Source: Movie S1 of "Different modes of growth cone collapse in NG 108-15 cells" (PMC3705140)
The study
The authors film NG108-15 cells, a neuroblastoma hybrid cell line with nerve-cell features that puts out neurite-like processes. The tip of a growing neurite carries a growth cone, a motile structure containing actin filaments and microtubules. Elsewhere in the paper they use fluorescent labels for actin and microtubules and confocal imaging to study the cytoskeleton in growth cones.

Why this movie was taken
It is the general overview of living cells and their neurites, at lower magnification than the growth cone movies. It is phase contrast, greyscale, a single panel, with no fluorescent marker shown. The paper describes the setting as ordinary dish culture without adherent or diffusible guidance gradients; no drug treatment is mentioned. The printed clock, read as hours:minutes:seconds, runs from 00:00:00 to 04:59:00, so about one frame per minute. Scale bar 20 µm.

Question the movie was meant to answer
How do the neurites of these cells behave over several hours when no external cue gives them a direction?

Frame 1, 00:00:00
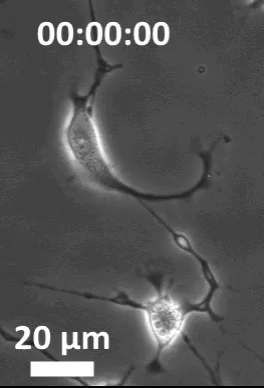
These NG108-15 cells are testing their surroundings with neurites, each a shaft tipped by a motile growth cone. From work on other growth cones, actin assembly pushes the leading edge outward while myosin-driven flow draws the network back. Adhesion lets that flow pull on the substrate, and microtubules entering the cone consolidate its advance into shaft. Phase contrast shows only the outcome of this contest, since neither polymer is labelled. With no imposed gradient, the movie asks whether neurites grow steadily or alternately extend, retract and turn.

The cells begin with neurites already established. The upper cell is elongated and bipolar: one pole continues into a branched process, the other into a thick neurite that curves through a wide arc to an irregular tip with a thin extension, so a neurite can bend strongly without an imposed cue. The lower soma is compact and phase-bright, probably thicker and less spread, and is multipolar. It carries a long tapering neurite with swellings along it, and short processes ending in fan-shaped, probably lamellar, growth cones. Its branched process reaches toward the upper cell's neurite through a thin, beaded strand; they appear to touch, but overlap is possible. A single frame cannot tell which tips are advancing.

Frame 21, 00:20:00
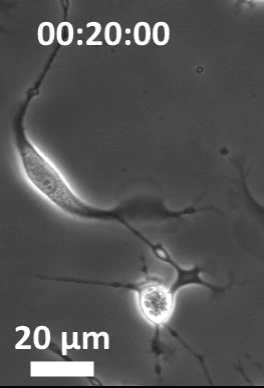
The upper cell is remodelling its leading neurite while its soma travels about 15 µm past the fixed substrate, so body and neurite move together. The hooked distal arc thins into a beaded segment by 13 minutes, then swings and shortens rapidly until the neurite is nearly straight by 20 minutes. That is what a shaft under tension should do once the adhesions holding its bend let go, probably with actomyosin pulling. Meanwhile the shaft nearer the soma spreads a broad, thin lamella from about 13 minutes, probably by local actin assembly, so protrusion is not confined to the tip.

The strand's junction moves with the upper neurite and the strand stays taut, favouring real attachment over overlap. The lower cell's angular branched process fills into a broad web with slender outgrowths, while its upper fan collapses to a thin process and its long neurite shortens modestly. Thus one cell extends and retracts different processes at once. From about 11 minutes a neighbour's thin lamella sweeps in to within a few micrometres of the neurite's tip filament by 19–20 minutes, without clear contact. The dark spot at the hook's tip separates by 3 minutes and was probably not neurite.

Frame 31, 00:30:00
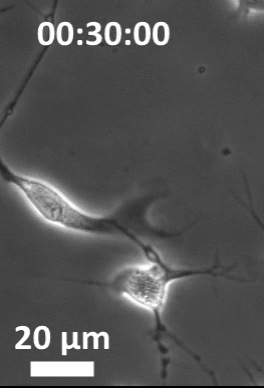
Both cells are redistributing their adhesion and cytoplasm, and neither is simply lengthening a neurite. The upper soma moves roughly 8 µm closer to its lamella. That lamella loses its rounded front from about 23 minutes and becomes a crescent, one lobe advancing while the distal neurite persists as a thin tail. A concave edge between two projections is what contractile actin would produce between adhered points, though uneven protrusion could also contribute. The neighbour's lamella condenses into a forked process over the same minutes and draws back, so a brief touch between the two fronts cannot be excluded as a trigger. The trailing process bows sideways out of view rather than pulling straight, so it may be slack or anchored off-field.

The lower cell flattens: its rounded soma dims, becomes angular and shifts about 6 µm toward the upper cell, broadening at the base of the long neurite. Its short upper process is resorbed, and its lower processes now share one stalk. The web narrows by about 27 minutes into a straight shaft with fine branches reaching farther outward, as expected if microtubules and bundling consolidate it. The strand remains intact, and probably bears tension, but the soma's own spreading could also explain its move.

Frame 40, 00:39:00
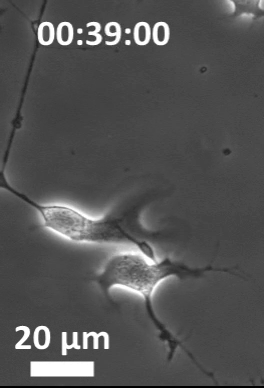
The upper cell pulls its rear forward while its front stays spread, so it is migrating rather than just growing a neurite. Its nuclear region advances about 6 µm, the trailing pole roughly twice that, and granular cytoplasm moves into the base of the lamella, probably driven by rear actomyosin contraction. The trailing process returns to view as two straight segments meeting at a small triangular node; this favours tension around an adhered point over the slackness I suggested earlier. The lamella's concave edge recedes slightly while its lower lobe broadens into a thin veil.

The lower soma keeps flattening and shifts about 6 µm toward the upper cell as its long neurite thins and fades to a short stub. Around 36 minutes the outward process thickens at its base and becomes ragged, suggesting cytoplasmic inflow and new protrusion, with little net tip advance. Below, one branch shortens by about 6 µm while its sister persists, so even branches on a shared stalk are regulated locally. The strand still connects the cells.

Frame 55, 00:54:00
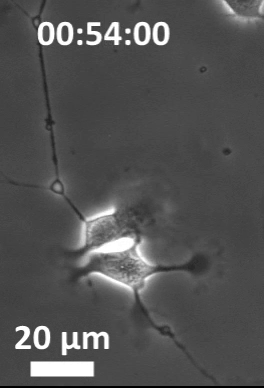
The upper cell completes its approach, drawing its rear forward by about 13 µm until its front lies against the lower cell. The beaded strand shortens and its swelling disappears into the narrowing junction between 44 and 49 minutes, so the link is probably resorbed under contraction as the bodies meet. The lamella's concave notch fills by about 46 minutes and becomes a broad, mottled sheet, so new protrusion now outweighs edge contraction there.

The trailing node is dragged about 17 µm while the process swings around a nearly fixed distal branch point. This corrects my earlier reading: the node is a mobile, force-balanced junction, now with a side branch pulled straight, and the firm anchor lies farther out.

The lower cell's ragged outward process fills, then by 52 minutes becomes a thin shaft with a swollen growth cone and faint veil; its fine distal filament is lost. Cytoplasm probably moved outward as the shaft bundled behind it. Its descending process resorbs a side branch but persists.

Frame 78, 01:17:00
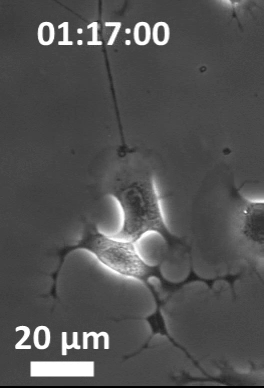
The upper cell reverses its polarity, spreading at the pole that had been trailing. It absorbs the triangular node into its body by 01:02, then lays a lamella around the process base as the old front recedes to a concave edge by 01:17. The distal branch point swings about 20 µm, so my calling it nearly fixed no longer holds; the process is being reeled in against a more remote, yielding anchorage.

The lower cell's outer growth cone condenses by 01:02 to a dark hub with filopodia and a small fan already about 10 µm ahead. The hub then stays almost in place while the connection to the fan thickens into a knotted shaft, so this is mainly consolidation with little net tip advance. A broad veil on the descending process similarly becomes a branched cone. Opposite, two blunt processes, one apparently from the upper cell, lengthen and merge into one curved process. Smooth arcs between adhered points suggest contractile edges.

A third cell arrives behind a broad lamella; the upper cell's old front retracts before visible contact with it, so contact inhibition by that cell is unproven. A thread does join the retreating front to the lower cell's hub from about 01:05, so that neighbour may hold or influence it.

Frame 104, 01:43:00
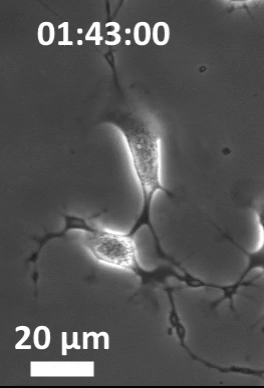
The upper cell turns its reversal into migration: its soma advances about 16 µm behind the new lamella, which spreads around the old trailing process, while the clump at that process's base passes into the body by 01:30. Its former front stretches into a narrow stalk that forks to the lower cell and its right-hand process. The first arm is an attached point left behind as the body departs. The second also grows: its dark tip advances roughly 10 µm between about 01:21 and 01:31, beside a thread already in place, until it merges with the lower cell's process. The distal branch point is drawn back into view, consistent with continued pulling.

The third cell's lamella overlaps these filaments by about 01:21 and meets a spike on the upper cell's flank by about 01:28, then collapses to thin strands, probably retraction fibres, as its body withdraws. That makes contact inhibition more plausible for this cell, though the upper cell reversed earlier. By about 01:38 another arm of the third cell joins the end of the lower cell's right-hand process and stays joined, so a neighbour can now pull on it.

The lower soma rounds and brightens, suggesting reduced spreading. Its descending cone loses its side branches and becomes a beaded shaft, probably through lost adhesion and bundling, with swellings that may be cytoplasm or organelles.

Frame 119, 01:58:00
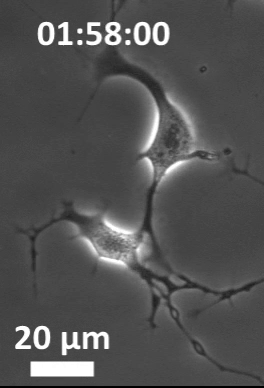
The upper cell narrows its front as it migrates, its old distal branch point absorbed by about 01:53. Its lamella becomes a thick arm ending in a small spread front, while the soma shifts about 8–10 µm obliquely away from that axis. The right flank first bulges, then between 01:50 and 01:53 a refractile, double-edged rod about 8 µm long comes into focus there. It blurs and swings around 01:56–01:57, so it stands free of the dish; it may be an unattached process or material stuck to the cell. Its speed does not identify it, since microtubules in other growth cones lengthen at about 6–7 µm per minute (PMC6056669), as fast as this or faster. The rear stalk lengthens as its fork slides toward the lower cell.

The lower soma dims and respreads. Its right-hand web opens into strands and puts out a short new process, while a swelling moves roughly 7–8 µm outward along the descending shaft, supporting moving cytoplasm or cargo, though shaft stretching may contribute.

The third cell's body leaves view, but it sends a pale lamella back, which condenses by 01:53 into a branched process while still several micrometres from the upper cell. Contact is therefore not needed for every lamellar collapse here. The branched process's faint veil then comes within about 2 µm of the rod.

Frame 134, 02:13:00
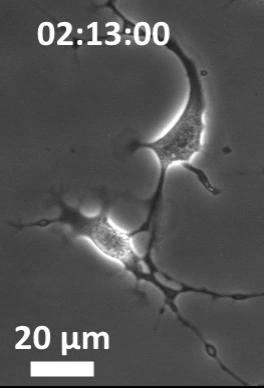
The upper cell draws out its leading arm and shifts its soma about 4 µm sideways, so tension now shapes the cell more than forward spreading. The arm sweeps roughly 10 µm outward and thins into a long arc as its spread front gives way to a branched node. On the concave flank, a short spike becomes a stalk with a fan and faint veil by 02:13, probably a new actin-driven growth cone. The refractile rod instead swings about 11 µm at its tip while keeping its shape, so it is not held by the dish.

The lower cell withdraws its roughly 20 µm outer branch, mostly between 02:00 and 02:06; the swelling left at the junction probably holds its cytoplasm. Meanwhile its neighbouring web spreads pale veils. Opposite, side branches shrink and the main processes straighten, consistent with tension from the third cell's arm still joined to the right-hand process. The upper cell's rear stalk separates into two tethers. The third cell's other process points to within about 1–2 µm of the rod's tip around 02:00–02:01, then fades to a thread, so a brief touch cannot be excluded this time.

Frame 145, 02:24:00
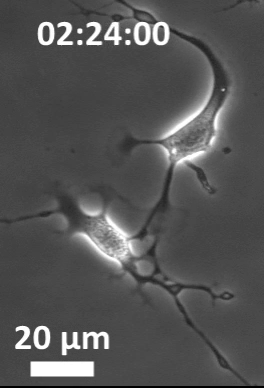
The upper cell keeps lengthening one neurite by moving its body. Its inner growth cone advances only 1–2 µm while the soma shifts about 4 µm away, drawing the short stalk out to roughly 10 µm, so the cone is probably adhered. The leading arm bows about 7 µm outward. A dish particle that the arm's edge was already pushing lies on the arm by about 02:20, then moves along it toward the soma; surface retrograde flow could do this, though the arm's own movement also contributes. One of the two rear tethers thins by about 02:18 to a faint thread beneath a pale veil, leaving a pointed base on the lower cell's web, but does not clearly part. The refractile rod swings out and back, as expected if unanchored.

The lower cell trades one process for another. Its right-hand process, earlier joined to the third cell's arm, withdraws at least 10 µm, fastest after 02:22, kinking and ending in a swollen bulb, which suggests lost distal attachment and collected cytoplasm. The opposite outer process meanwhile extends beyond view. Along the descending shaft, the swelling flattens while moving about 5 µm outward, again supporting outward transport or stretching.

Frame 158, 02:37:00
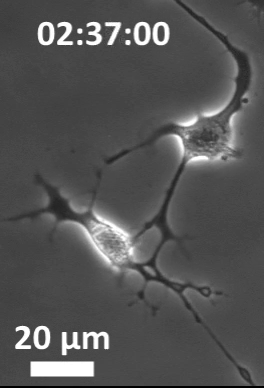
The upper cell finally grows a neurite from its tip. Until 02:30 the inner cone barely moves; by 02:37 it has turned toward the lower cell and advanced about 8 µm, while the soma shifts about 4 µm the other way. The shaft is now roughly 25 µm long and thicker at its base. Its fan has narrowed to a slender tip, as expected if microtubules and bundling consolidate the advance. Meanwhile the lower cell condenses veils into an upright process ending about 4 µm from that tip; attraction is possible, but chance alignment remains open.

The refractile rod swings up and slides partly across the soma, its tip still clear of the flank, so it moves with the cell surface. The arm particle now keeps its distance from the soma, so my surface-flow explanation is weakened.

The lower cell's opposite web contracts into a spiky star. The thinned tether thickens again by about 02:34, and the tethers' fork becomes a tight triangular node, so that link was rebuilt or refilled. The bulbed process retracts about 6 µm more, while the descending swelling moves about 8 µm outward, further supporting transport or stretching.

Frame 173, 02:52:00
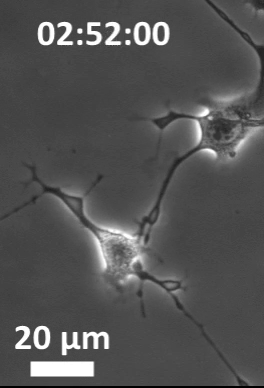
The upper cell reverses its recent tip growth. The slender neurite withdraws about 15 µm between 02:37 and 02:42, pooling into a thick club, as expected when distal adhesion fails and cytoplasm is drawn back. By 02:44 its tip trails a thread to a pale veil aimed below, and by 02:52 it has become a small triangular cone with spikes on several sides. Retraction here resets the tip to explore again. It withdrew from the lower cell's upright process without visible contact, so attraction looks less likely. Meanwhile the soma shifts about 6–7 µm away, broadening into the arm's base, and the refractile rod comes to lie across it, one end projecting from the flank.

The rear stalk's node slides toward the lower soma and loses its link to the web between 02:47 and 02:50. The bulbed process is already shortening from about 02:43 and recoils several micrometres as its distal filament lets go around 02:47–02:49, so its own released end explains the recoil at least as well as the lost link. The lower soma dims and respreads about 3–4 µm away from its stretched, thinning web.

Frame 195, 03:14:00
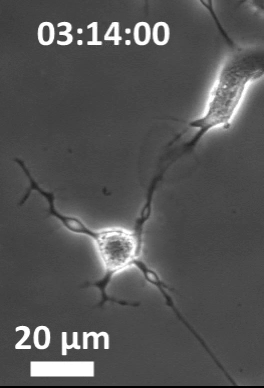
The upper cell resumes body translocation, pouring its cytoplasm into the base of the leading arm. Its flanks tighten from concave arcs into two nearly parallel, phase-bright edges and the body shifts roughly 10 µm, mostly after 03:03, as expected if cortical actomyosin squeezes a less-adhered soma toward a tensed front. The tip-grown neurite is sacrificed: its cone rounds into a small loop by 03:10, then merges into a short spike at the cell's rear, leaving thin threads that are probably retraction fibres. The rear stalk spreads a pale veil along its own shaft from about 03:03, so even a trailing tether can still protrude.

The lower cell rounds and brightens as it builds a replacement process. A veil beneath its soma darkens by 03:03, gains a stalk by 03:07 and ends in two branches, probably as the soma withdraws around an adhered, bundling cone. Its upright process retracts by 02:59, further weakening attraction, and its long outer filament disappears by 03:07.

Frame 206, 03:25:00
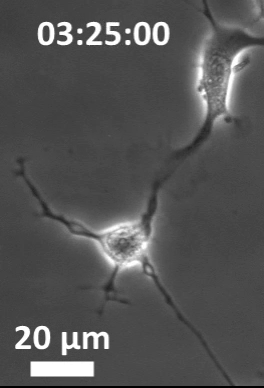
The upper cell consolidates its rear as it turns upright and spreads at its front, where thin cytoplasm broadens between the two leading processes. The short spike left by the abandoned neurite zips sideways into the rear stalk by about 03:18. The stalk then thickens as the flanking veil becomes less distinct, probably through bundling plus cytoplasm flowing in, so retracting a neurite can feed a neighbouring process. Even so, the opposite rear corner sends out a thin projection from about 03:18–03:20, which fans into a faint veil by 03:25. The cell therefore still protrudes from its trailing end, probably by actin assembly.

The lower soma shifts about 3 µm toward the upper cell, as expected if the stalk bears tension, though its own movement could also contribute. The stalk's loop closes, and the lower cone stays almost in place while its base stretches, supporting my view that it is adhered. Side branches on the two long processes are absorbed and their shafts smooth, leaving small new spikes mainly at the outer tip.

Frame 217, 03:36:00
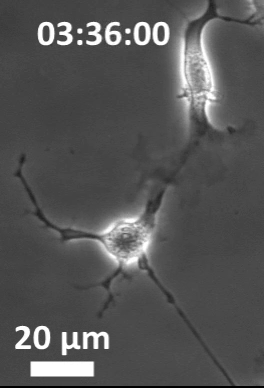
The upper cell shifts its spreading back to its rear, undoing the front-led advance of the last half hour. Its thin front sheet narrows from about 03:29 into an arm carrying a slim side process, while its soma slides about 6 µm sideways and slightly rearward, and granular cytoplasm moves into the stalk base. The middle of the stalk thins as pale veils spread from both sides, especially after 03:29, so the bundling I inferred earlier was temporary. Local actin protrusion probably drives the veils, with tension straightening the stalk. A dark dish particle that the cell had picked up and carried on its rear edge now sits on the rear-corner projection and moves with it; a smooth concave edge stretches between that point and the soma, as expected of a partly adhered projection.

The refractile rod on the right flank turns across the cell and moves roughly 8 µm rearward relative to the nucleus. Surface flow could carry it, though cell rotation could contribute.

The lower cell withdraws one branch of its descending cone by about 03:30 while sister branches persist. Its outer process bends more, with little tip advance.

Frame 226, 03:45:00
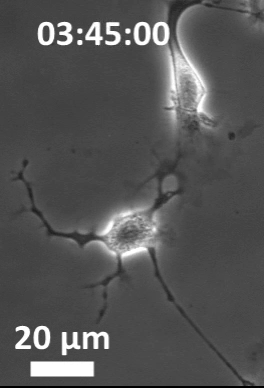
The upper cell continues to shift its body rearward, toward the lower cell, and gives up one rear attachment. Its nuclear region moves roughly 4–6 µm while the front stretches into a narrow, curved neck. Its rear-corner projection lets go between about 03:39 and 03:40: the smooth concave edge recoils within a minute, and the carried dish particle is left behind almost in place. That fits a tensed, adhered projection that failed along its link, the particle merely marking where it ended. The refractile rod then emerges at that corner, its other end showing on the opposite flank, and the right flank draws into a sharp corner, probably under cortical tension.

The rear stalk thins near the soma as its veils condense into filaments and a dark web beside the lower cell. A hole about 5 µm wide opens in this web, as contraction between adhered strands would produce.

The lower soma shifts 2–3 µm toward the stalk and its underside tightens between processes. The outer process's swelling moves about 5 µm inward, so cytoplasm or cargo may travel toward the soma too. The descending shaft swings sideways, bringing a distant branched node into view.

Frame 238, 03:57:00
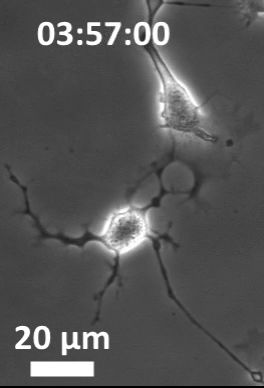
The upper cell consolidates its rearward shift: its nuclear region moves about 5–6 µm toward the lower cell, while the front draws into a narrow, two-edged neck. Granular cytoplasm at the stalk base merges into a broadening rear by about 03:53. Cortical contraction probably drives the cytoplasm rearward. The refractile rod now lies along that rear edge with one end projecting as a short club, so the club is carried there rather than grown. A fine filament leaves the right flank's corner from about 03:47, so that corner was probably pulled locally rather than shaped by cortical tension alone.

The web's hole doubles to about 10 µm and stays round as its far rim darkens and moves outward. Edge tension plus material gathering in the rim would explain this, though outward spreading of the web may contribute. The web formed on the stalk between the cells and still reaches the upper cell's rear, so it need not belong to the lower cell.

The lower soma rounds and brightens as a faint fan beside it condenses into a branched process by about 03:51–03:57. The descending cone again straightens into a shaft with little tip advance. The outer process's hooked tip swings outward, mainly at 03:49–03:51, so this is partly unbending rather than growth.

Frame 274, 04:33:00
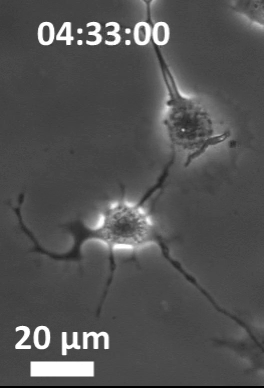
The perforated web between the cells collapses into one straight strand. The hole loses its round outline by 04:03, its far rim is gone by 04:15 (optical ripples briefly obscure the view), and the remaining zigzag strand straightens by 04:27. Lost adhesion followed by contraction and bundling would explain this, so the rim was a temporary hold; a dark patch it leaves behind fades. The strand descends from the stalk that has linked the cells throughout and keeps reaching the upper cell's edge, which favours attachment, though its last few micrometres are faint.

Both somata then flatten. The upper cell, about 5 µm further rearward, loses its bright flanks and shows its granules clearly. Its neck swings out and back. The refractile rod at its rear swings until its inner end also stands clear by 04:23, looking like a second arm, but its length stays near 17 µm, so this is rotation, not new growth. The lower soma dims after 04:15, with smooth arcs between processes, while the outer process's base widens into a dark triangle, probably with inflowing cytoplasm, and its shaft bends more tightly.

The branched process beside the descending shaft is mostly absorbed by 04:15. A spiky sheet of uncertain origin now meets that shaft distally.

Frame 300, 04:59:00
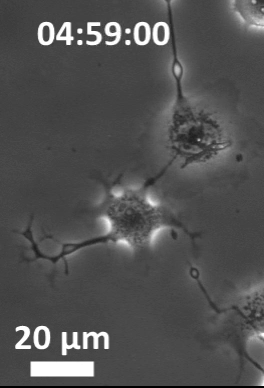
The lower cell ends the movie by exchanging processes again: it loses two and makes one, while it shifts about 3 µm toward the upper cell. Its descending process, roughly 20 µm long, withdraws between 04:37 and 04:42, leaving a nub under the soma, as expected when adhesion fails under tension. Its long descending shaft thins near the body and parts after 04:55, leaving a stub and a separate segment with a ring-like swelling. A new cell arrives at the far end and probably owns the spiky sheet. Its pull might have broken the shaft. On the same flank, a faint fan condenses into a branched process. The outer process's dark triangle opens into a loop as its base becomes shaft and its tip branches.

The upper cell spreads a faint veil. Its neck zips into one strand, and a phase-bright swelling or remaining gap travels about 8 µm toward the soma. The strand between the cells shortens and now visibly meets the upper body, favouring attachment.

Over five hours, these neurites repeatedly extended, withdrew and turned, without sustained directional growth.

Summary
These NG108-15 cells shape their processes through competing protrusion, adhesion and contraction, probably actin-driven spreading against actomyosin pulling, with microtubules consolidating shafts; phase contrast shows only the outcome. The upper cell straightened its curved neurite by 00:20, moved its body to the lower cell by 00:54, then reversed polarity around 01:17 and left along its old trailing process. As its body departed, adhered points were drawn into stalks (01:43–02:24), one of whose arms also grew at its tip before fusing with the lower cell's process. One inner cone extended mainly at its tip by 02:37, then withdrew about 15 µm by 02:42. After 03:14 the cell first moved forward, then shifted rearward from about 03:36.

The lower cell stayed multipolar. It repeatedly condensed veils into shafts, resorbed branches and sent out replacements, while its soma alternated between rounded and spread. A stalk linking the cells spread into a perforated web and collapsed back to a strand by 04:27. By 04:59 the lower cell had lost its descending process and its long shaft had parted; both somata had flattened, and the strand still linked the cells.

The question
Without an imposed cue, these neurites did not grow steadily in one direction. They extended, withdrew, bent, branched and were replaced over minutes to tens of minutes, and separate processes of one cell did opposite things. The frames at 00:00, 01:17, 02:24, 03:36 and 04:59 show a changed arrangement each time; the 02:37–02:52 sequence shows growth, retraction and renewed spiking at one tip.

The movie answers partly. The behaviour is clear, but only two cells are followed throughout, many tips leave view, and body movement mimics growth. Neighbours are a real complication: a third cell's lamella touched both cells' filaments around 01:21–01:28, and its arm stayed joined to the lower cell's right-hand process from about 01:38. Contact and pulling can therefore act as cues, so randomness is not proven. A refractile rod on the upper cell from 01:53 kept its shape and moved with the cell, so it should not be counted as a growing neurite.

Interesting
First, body movement lengthens some neurites while their tips barely advance (most clearly 02:13–02:24). This could mean soma traction builds neurites. I am fairly confident of the geometry, less of the force; tracking tip and soma with traction microscopy, with and without low-dose blebbistatin, would test it.

Second, the lower cell often loses one process while building another (02:24, 03:14, 04:59), and swellings move both ways along shafts. Processes may compete for cytoplasm or share tension. I have low to moderate confidence, because turnover may simply coincide and a neighbour was pulling on one of them. Cutting one process by laser and measuring its sisters, with labelled membrane and volume, would test it.

Third, veils spread from shafts and from the cell's trailing side (03:03–03:36), then condense into filaments and webs. Shafts may keep local actin-assembly sites. I am confident of the veils, moderately of actin; live actin labelling and local Rac or Arp2/3 inhibition would test it.

